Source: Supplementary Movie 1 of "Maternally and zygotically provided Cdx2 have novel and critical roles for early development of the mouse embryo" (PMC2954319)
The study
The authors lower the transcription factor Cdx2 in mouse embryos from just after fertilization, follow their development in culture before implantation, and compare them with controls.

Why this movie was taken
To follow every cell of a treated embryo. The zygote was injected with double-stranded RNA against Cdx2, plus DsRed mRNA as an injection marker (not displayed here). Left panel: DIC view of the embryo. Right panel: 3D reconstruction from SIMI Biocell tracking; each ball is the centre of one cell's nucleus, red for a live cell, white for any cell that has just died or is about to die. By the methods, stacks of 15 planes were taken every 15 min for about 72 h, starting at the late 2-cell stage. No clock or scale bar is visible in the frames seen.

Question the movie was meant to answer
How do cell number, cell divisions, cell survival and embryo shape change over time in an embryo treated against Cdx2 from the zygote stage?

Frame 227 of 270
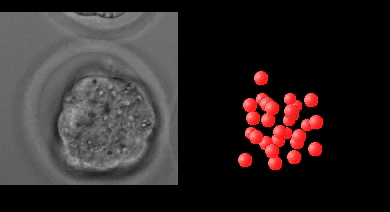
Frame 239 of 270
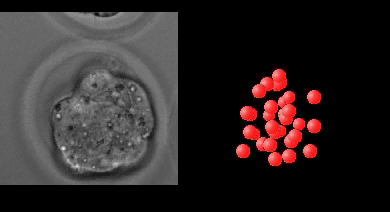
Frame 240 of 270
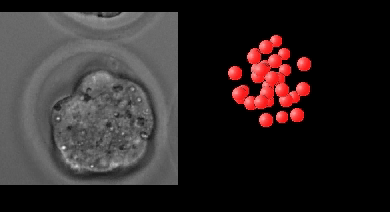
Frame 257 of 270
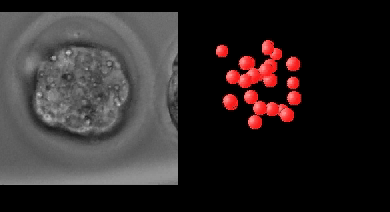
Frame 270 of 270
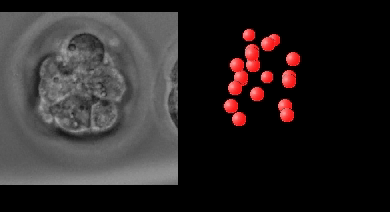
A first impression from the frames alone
Late nuclear loss appears weighted toward the centre of the embryo, not only its outer layer. Seen: at frame 239 many nuclei overlap in the centre. At frame 254, two of the three marked positions lie near the centre. By frames 262-270 the centre is sparse, while the right-flank column of nuclei present at frame 246 largely persists. Knowledge: Cdx2 acts mainly in outer, trophectoderm-forming cells, so a purely cell-autonomous defect should hit outer cells first. Inference: inner cells may die secondarily, inner cells may move out to the surface, or the projection may mislead, because central balls can be outer cells at the top or bottom. Some marks at the first burst were on the flanks, so the bias is partial.

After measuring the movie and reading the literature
Dying cells are both inside and outside
When mouse embryos lose the gene regulator Cdx2, cells die inside the embryo as well as on its surface, and the paper had already counted this embryo by embryo.

The decisive test, each lost cell's distance to the embryo surface, cannot be run here because the tracking coordinates are not available. What follows rests on projection, on ball size and overlap, and on the authors' own counts.

The first reader saw nuclei vanish from the middle of a Cdx2-depleted embryo and asked why inner cells die when Cdx2 works in outer, trophectoderm-forming cells. Seven cells are marked as dying. Only two of the seven are clearly central in projection (depth 0.80 and 0.76); four lie on the flanks or at intermediate depth and one is already detached. Of the two central ones, one is a large, front-most ball and could be a surface cell; the other is covered by several balls.

The late sparse centre is real: core fill drops to 0.28 by frame 270. Its cause is mixed. The core empties before any mark, refills to 0.74 at frame 254, and empties again after the last mark while ball area is nearly constant, as DIC shows cells rounding up. But core fill also drops when balls are lost, and at frames 260-261 two balls vanish, at least one apparently without ever being marked. I cannot say how much is movement and how much is loss.

In two other depleted movies, marks look central in mmc3 and not in mmc1; the rescue movie has none.

The paper already answers the question. The movie is the Fig. 2E embryo. Its tree reads as 32 endpoints with seven dashed branches, matching only embryo 14 of Fig. 3A and row 5 of Supplementary Table 1: five deaths inside, two outside. That link is inference; fewer balls are visible at the end (about 19) than the 25 listed as live. The hunch thus leans the same way as the authors' scoring, but 5/17 against 2/15 is not significant (p = 0.40), and over nine embryos 14/114 inside and 17/162 outside died (p = 0.70). The text says that death did not discriminate between compartments, and that this was unexpected. Rows 6 and 7 of the table are inconsistent; if their deaths are swapped, the mmc3 embryo lost two inside and three outside cells, although its marks look central. That warns against reading depth from the projection.

Mechanism is untested. Every cell was depleted from the zygote, so nothing requires outer cells to suffer first. A later knockout confirms early death.

Verdict: partly seen, already in the source paper, low interest.

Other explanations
1. Projection effect: central marks are top or bottom surface cells. FOR: one of two central marks is front-most; the mmc3 comparison above. AGAINST: the other is covered by several balls; 5 inside deaths are scored in the likely same embryo. About 35% for the front-most mark, 15% as the whole account.

2. Live cells move outward or the embryo loosens, emptying the centre. FOR: core fill fell before the first mark, rose from 0.47 to 0.74 between death events, and fell from 0.40 to 0.28 after the last mark with near-constant ball area; DIC at 262-270 shows rounding cells and clefts. AGAINST: core fill also drops at 245-246, 256-257 and 260-261, when balls are lost; the last includes at least one apparently unmarked ball. I cannot separate the shares. About 75% that it contributes, 45% that it is the larger part.

3. Inner cells die secondarily to outer-layer failure. Not tested. All cells were depleted from the zygote, and Nanog mRNA is undetectable at the 16-cell stage, so a direct effect is also possible. 25%.

4. Some losses are tracking ends, not deaths. FOR: at least one ball vanishes unmarked at 260-261, and the tree has one short solid branch. AGAINST: it cannot explain the seven marked cells. About 60% for at least one unmarked loss; under 5% as the whole account.

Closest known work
PMC2954319 (source, opened): same embryo, same question, inside and outside deaths counted per embryo; concludes no compartment preference. Left as new: only the inferred match of this movie to one table row.

PMC4319684 (opened, cell-death passages): Cdx2 maternal-zygotic knockout embryos show death from the morula stage, 4.1 vs 1.7 dead cells per embryo. Same early death; no inside/outside split in the passages read.

Other hits of checks were seen as openings only.

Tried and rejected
Circle-fit ball counts: under-count overlaps, not used for totals. Ball size as continuous depth: only two classes. Core fill as a proxy for central death: rejected, since it rises and falls without marks and is 0.31-0.56 in the rescue movie, which has none. My first reading, that late clearing is mostly rearrangement of live cells: weakened after frame-by-frame inspection found apparently unmarked losses at 260-261. Focus and view shifts (reconstruction at 240, DIC around 243-244) move the whole cloud and do not create marks; repeated reconstruction frames exist (252, 259, 263).

